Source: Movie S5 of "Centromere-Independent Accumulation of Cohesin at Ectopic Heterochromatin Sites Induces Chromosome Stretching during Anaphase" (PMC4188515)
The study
The authors use Drosophila melanogaster strains with rearranged chromosomes, some carrying blocks of pericentric heterochromatin away from the centromere, and ask how the position of heterochromatin relates to the cohesin complex and to chromosome behaviour in mitosis. They film neuroblasts in brains of third-instar larvae.

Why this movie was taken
It shows a dividing neuroblast with wild-type chromosomes, apparently as the reference for similar movies of rearranged strains. DNA is labelled with the histone fusion H2AvD-mRFP1, shown here in cyan; no other marker is named. There is one panel, with several labelled nuclei or chromosome masses in the field; the paper does not mark which is the neuroblast. The printed clock (h:min:s) runs from 00:00:00 to 00:08:31.6 over 23 frames, about 23 s apart on average. Whether clock zero has a biological meaning is not stated. No scale bar is visible. The related movies were made by wide-field imaging with a 100x objective and deconvolution, on gently squashed brains; this probably applies here too.

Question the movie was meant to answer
How do the chromosomes of a wild-type neuroblast move and change shape during division?

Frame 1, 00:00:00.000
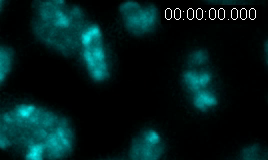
A larval brain neuroblast is a large stem cell that divides asymmetrically, renewing itself and budding off a smaller ganglion mother cell. Before it divides, cohesin rings hold its replicated sister chromatids together, and in flies as elsewhere cohesin is especially abundant in the heterochromatin flanking the centromeres. There it resists the pull of spindle microtubules on sister kinetochores until separase cuts it and the sisters part, centromeres first and arms trailing. Moving heterochromatin along an arm might shift where sisters stay joined, so this wild-type division sets the standard for how cleanly chromosomes should separate. H2AvD-mRFP1 reports chromatin only; spindle, cohesin and membranes are unseen.

Several neighbouring cells appear to be in interphase: their chromatin fills rounded nuclei, with dense bright patches that are probably clustered heterochromatin. Two masses look different. One is a compact, lumpy column of chromatin standing alone in a wide unlabelled space, as expected for condensed chromosomes gathered near a metaphase plate. Fly neuroblasts do not fully dismantle the nucleus at this stage: in other work a leaky nuclear envelope and lamina persist around the spindle (PMC8491657). The other mass is a dense bar beside a large diffuse nucleus, which could be a plate seen edge-on or a small, compact nucleus. Neither shows two separated chromatid sets, so anaphase is not evident; a single frame cannot settle which cell will divide.

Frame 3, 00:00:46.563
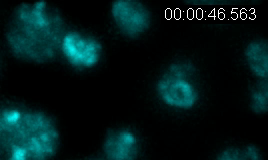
The chromosomes of the solitary cell open out, perhaps as sister chromatids begin to be pulled apart, though no gap yet divides them into two sets. The mass is still a lumpy column at 23 s; by 46 s it is shorter and about a third wider, and its lower part is a ring around a dark centre with fainter chromatin beside it. Centromeres tugged toward opposite poles while arms still touch could leave such a hole. Chromosomes ringed around the spindle axis also look like this when viewed toward a pole, but a column seen edge-on at 23 s would have to turn by nearly a right angle in 23 s. A partial tilt or a different optical section through the plate remains possible, so anaphase onset is suspected rather than shown.

The bar beside the large nucleus shortens and broadens steadily into a cupped oval with a brighter rim. A flattened plate turning from edge-on could do this, but so could a changing section through a compact nucleus.

Interphase neighbours keep their dense, probably heterochromatic patches while the tissue drifts together, so the masses' displacement mostly reflects tissue movement rather than chromosome transport.

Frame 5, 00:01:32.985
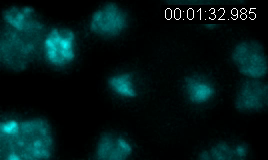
The solitary cell enters anaphase: its sister chromatids part and travel in two sets, as expected when separase has cut cohesin and the spindle pulls them to opposite poles. Neither cohesin nor the spindle is labelled here, but in a companion wild-type neuroblast from this study the cohesin subunit Rad21 dims on the metaphase plate and is gone once the sisters have split. Chromatin is one mass at 46 s, two sets by 70 s, and almost twice as far apart by 93 s. The right-hand set advances against the leftward tissue drift, so this is real chromosome transport.

At 70 s the left set is a V pointing poleward, with arms trailing toward its sister, as expected when kinetochores lead and microtubules pull on centromeres. By 93 s it is a tighter wedge with shorter tails, probably because arms have been reeled in. No chromatin bridge is visible, so separation looks clean at this resolution.

The brighter mass beside the large nucleus becomes blocky, with distinct dense patches, probably condensed chromosomes, but remains undivided.

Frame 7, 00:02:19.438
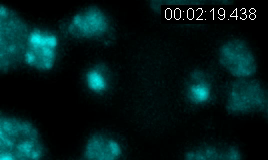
The dividing cell moves into late anaphase, as its two sister sets continue apart but lose speed. Their separation grows by roughly a third over 46 s, with about two-thirds of that gain in the first half. The left set outruns the leftward-drifting neighbours while the right set barely moves, so both are travelling poleward relative to the tissue. Chromosome-to-pole movement is probably nearing its end, with spindle elongation perhaps supplying the remaining separation, though no spindle marker confirms this.

Each set shrinks from a trailing wedge to a small, brighter clump as chromatid arms catch up with their centromeres. Late-anaphase chromosomes compact further in other cells, which may contribute, though focus could also brighten them. Faint chromatin still flanks the right-hand clump, but no bridge spans the gap, so wild-type sisters appear fully disentangled.

The blocky mass beside the large nucleus only rearranges its dense patches; without segregation, a compact interphase nucleus remains as plausible as condensed chromosomes.

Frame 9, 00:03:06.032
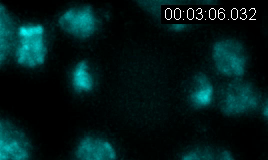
The two sister sets are still being driven apart, now at a slow, nearly constant pace. Their separation grows by just under a fifth over 46 s, split about evenly between the halves and matching the rate just before 2:19. A fast phase followed by steady slow movement fits spindle elongation, with microtubules sliding apart at the midzone, taking over from chromosome-to-pole pulling, though the spindle is unseen. Measured against the drifting neighbours, the right-hand set now travels farther, nearing the two nuclei beyond it.

The left set lengthens across the division axis into a taller, less bright wedge, and the fainter chromatin beside the right-hand clump becomes clearer. The sets are probably spreading sideways at their poles; early decondensation or a focus change could look similar. No bridge joins them, and any size asymmetry between daughters is not yet evident.

The blocky mass remains undivided, now diffuse with one dense cap, favouring an interphase nucleus with clustered heterochromatin.

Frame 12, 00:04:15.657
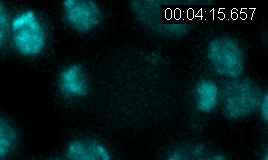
The sister sets are reaching the end of their separation and probably entering telophase, the stage when daughter nuclei form. The gap between them grows by only about a tenth in 70 s, and roughly half of that comes in the first 23 s, so the steady pace noted earlier is now fading. Spindle elongation is probably nearing its limit, with the right-hand set almost against its neighbouring nucleus.

The right-hand chromatin evens out from a bright clump with a dim flank into a smooth, compact bar, so the fainter material was probably part of that set. The left set broadens along the division axis and its peak brightness falls. This suits early decondensation, although tilt or focus could contribute. Nuclear envelope reassembly is unseen, the daughters' identities remain unclear, and no chromatin bridge spans the gap.

The undivided mass rounds up beneath its dense cap, further favouring interphase, though the cap could be a separate overlapping nucleus.

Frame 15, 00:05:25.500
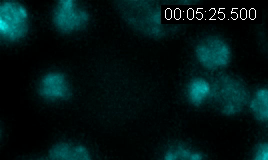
The two sister sets stop travelling and begin to look like young nuclei, so the cell is now probably in telophase. The gap between them widens by less than a tenth in 70 s and hardly at all in the last 23 s, which suggests spindle elongation is nearly finished. Both sets still move slightly outward relative to the drifting neighbours.

The two sets now differ. The left one loses its dense streak and wedge outline and becomes a larger, dimmer, rounded mass, so its chromatin is probably decondensing. The right one shortens from a bar into a small ball and brightens while a nucleus beside it dims, so it is not visibly decondensing yet, unless a turn toward end-on view hides it. In larval neuroblasts the nuclear compartment is pinched and resealed unequally, giving the self-renewed daughter the larger nucleus (PMC8491657). The small right set lies against other small nuclei, where a companion wild-type neuroblast also places its smaller daughter, so it may be the ganglion mother cell's; this is tentative. A very faint histone haze, probably free histone in the cytoplasm, fills a rounded region between the sets and fades before reaching the right one, which fits a larger cell body on the left.

A faint speck lying off the division axis disappears without joining either set, so it is not a bridge. The undivided mass resolves into a round nucleus with a dense patch, further supporting interphase.

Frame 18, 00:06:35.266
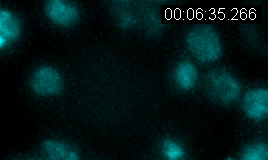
The sister chromatin sets finish separating and mature into two unequal daughter nuclei, consistent with late telophase. Their gap holds steady for about 46 s, then shrinks by a few percent by 6:35. The left nucleus follows the drifting tissue, while the right one shifts past its neighbours, partly inward and about as much sideways, opening a dark gap beside the diffuse nucleus it had nearly touched. The outward push has evidently ended. The spindle may be starting to disassemble, letting the nucleus relax, but reshaping of the small daughter by the furrow could also move it: in other larval neuroblasts constriction finishes on average nearly eight minutes after anaphase onset (464 s; PMC4544045), so cytokinesis may still be under way here. A tilt or roll of the pair is also possible.

The left nucleus enlarges into an evenly filled disc and the right becomes a smooth oval, both dimmer. Nearby nuclei do not fade comparably, so the chromatin is probably decondensing and spreading rather than just bleaching. The left nucleus is now clearly larger, strengthening its tentative assignment as the self-renewed neuroblast's. No lagging chromatin is visible between them.

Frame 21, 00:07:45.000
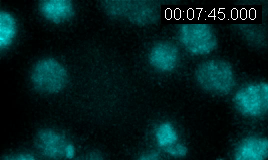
The daughter nuclei move back toward each other while both swell, so the cell is leaving mitosis. The gap between them narrows by about a sixth in 70 s, at a steady or slightly rising pace, which makes the small recoil seen at 6:35 a sustained movement. Both nuclei move inward against the tissue drift, the right one farther, by more than half its own diameter relative to its neighbours. In a companion wild-type neuroblast with a visible cell body, the daughter nuclei likewise draw together as the furrow closes, so this approach probably belongs to normal cell exit from mitosis. Spindle disassembly and relaxing of the daughter cells as cytokinesis completes could let the nuclei recentre. The line joining the pair also swings by several degrees, so some roll of the cells may contribute; membranes and microtubules are unseen.

The right nucleus goes from an oval to a round disc and the left expands too, each gaining roughly a third in area. This fits import through envelopes that have resealed, since in other larval neuroblasts the nuclear barrier returns in late telophase (PMC8491657), with chromatin decondensing further. The left stays larger by about the same proportion, so its assignment as the neuroblast's remains reasonable but unproven.

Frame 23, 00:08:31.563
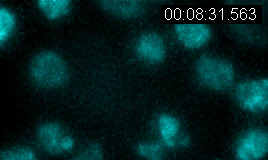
The daughter nuclei are still recentring, but the recoil is slowing as the cell leaves mitosis. The gap between them closes by about another tenth in 46 s, roughly three-quarters of it in the first half. The smaller right nucleus makes nearly all of this movement, pulling farther from the nuclei beside it, while the larger left one keeps pace with the tissue. Such one-sided movement suggests the smaller daughter is relaxing after cytokinesis, or that leftover spindle or midbody microtubules draw its nucleus inward; neither is labelled.

The two nuclei now grow differently. The left one keeps enlarging, by roughly 10-20% in area, and dims as its chromatin probably continues to spread, while the right one's growth is levelling off, so the size difference widens. In other larval neuroblasts the stem cell's nucleus grows extensively after resealing while the ganglion mother cell's changes little (PMC8491657), which strengthens the assignment of the left daughter as the neuroblast, although depth is not measured here.

No bridge or stray chromatin lies between them. At this resolution, the wild-type division ends with its sisters cleanly parted within about seven and a half minutes of anaphase onset.

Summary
In a dividing neuroblast, cohesin holds sister chromatids together until separase cuts it, and the spindle then carries the sisters apart. H2AvD-mRFP1 shows only the chromatin, so those causes come from other work. The chromosomes form one condensed mass from 0:00 to 0:46, widening at the end, and have split into two sets by 1:10. The sets separate fast until 1:33, one of them led by a poleward point with arms trailing, as expected when kinetochores are pulled. Separation then slows to a nearly steady pace by 3:06; each set compacts until about 2:19 and then begins to broaden. Spindle elongation probably drives this slower phase, which fades by 4:15 and almost stops by 5:25. The sets then round up and swell into smooth daughter nuclei of unequal size, the left one first, probably as chromatin decondenses and the nuclear envelope, which in other fly neuroblasts persists in leaky form through mitosis, reseals (PMC8491657). After about 5:49 the nuclei move back toward each other, and by 8:31 they have closed over a quarter of their widest gap. The growing size difference suggests a self-renewed neuroblast and a smaller ganglion mother cell.

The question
The movie answers this partly: clearly for anaphase to early nuclear re-formation, poorly before that. Wild-type chromosomes leave a single mass between 0:46 and 1:10, move poleward quickly, then separate slowly until about 5:25. They change from a lumpy column (0:00) to wedges with short trailing arms (1:33), compact clumps or bars (2:19–4:15), and round nuclei (6:35–8:31). No bridge or lagging chromatin is visible between the sets, although thin threads or material out of focus could be missed. By contrast, the companion C(2)EN film shows chromatin lagging between the sets and long tails on the separating masses for minutes. Prometaphase and alignment are not documented, individual chromosomes are unresolved, and centromeric heterochromatin and cohesin are unmarked. One cell of each kind cannot show normal variation or establish a difference between strains.

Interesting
The daughter nuclei recoil after telophase, mostly through movement of the smaller one. Cell relaxation after cytokinesis or leftover microtubules could cause this. I am confident of the apparent approach, since a companion wild-type division shows it too as its furrow closes, but less so of the mechanism, since rolling of the tissue could contribute. Filming tubulin and membrane markers in three dimensions, then cutting the midbody with a laser, would test it.

The nuclear size difference becomes obvious only from about 5:00, after segregation, and is still widening at 8:31. Sisters should inherit equal DNA, so the difference probably lies in the nuclei rather than their chromosomes. In other larval neuroblasts it arises from unequal resealing of the envelope and then from growth that appears to depend on a membrane reservoir kept mostly by the stem cell (PMC8491657). I am moderately sure the same happens here. Measuring total histone signal, nuclear volume and a nuclear membrane marker in both daughters would test this, ideally also in mutants that divide symmetrically.

The new nuclei look smooth at 8:31, whereas several interphase neighbours have dense patches. Heterochromatin clusters may re-form later, although blur could hide small ones, so this is tentative. Longer filming with an HP1 marker, in wild-type and rearranged strains, would show when clusters return.

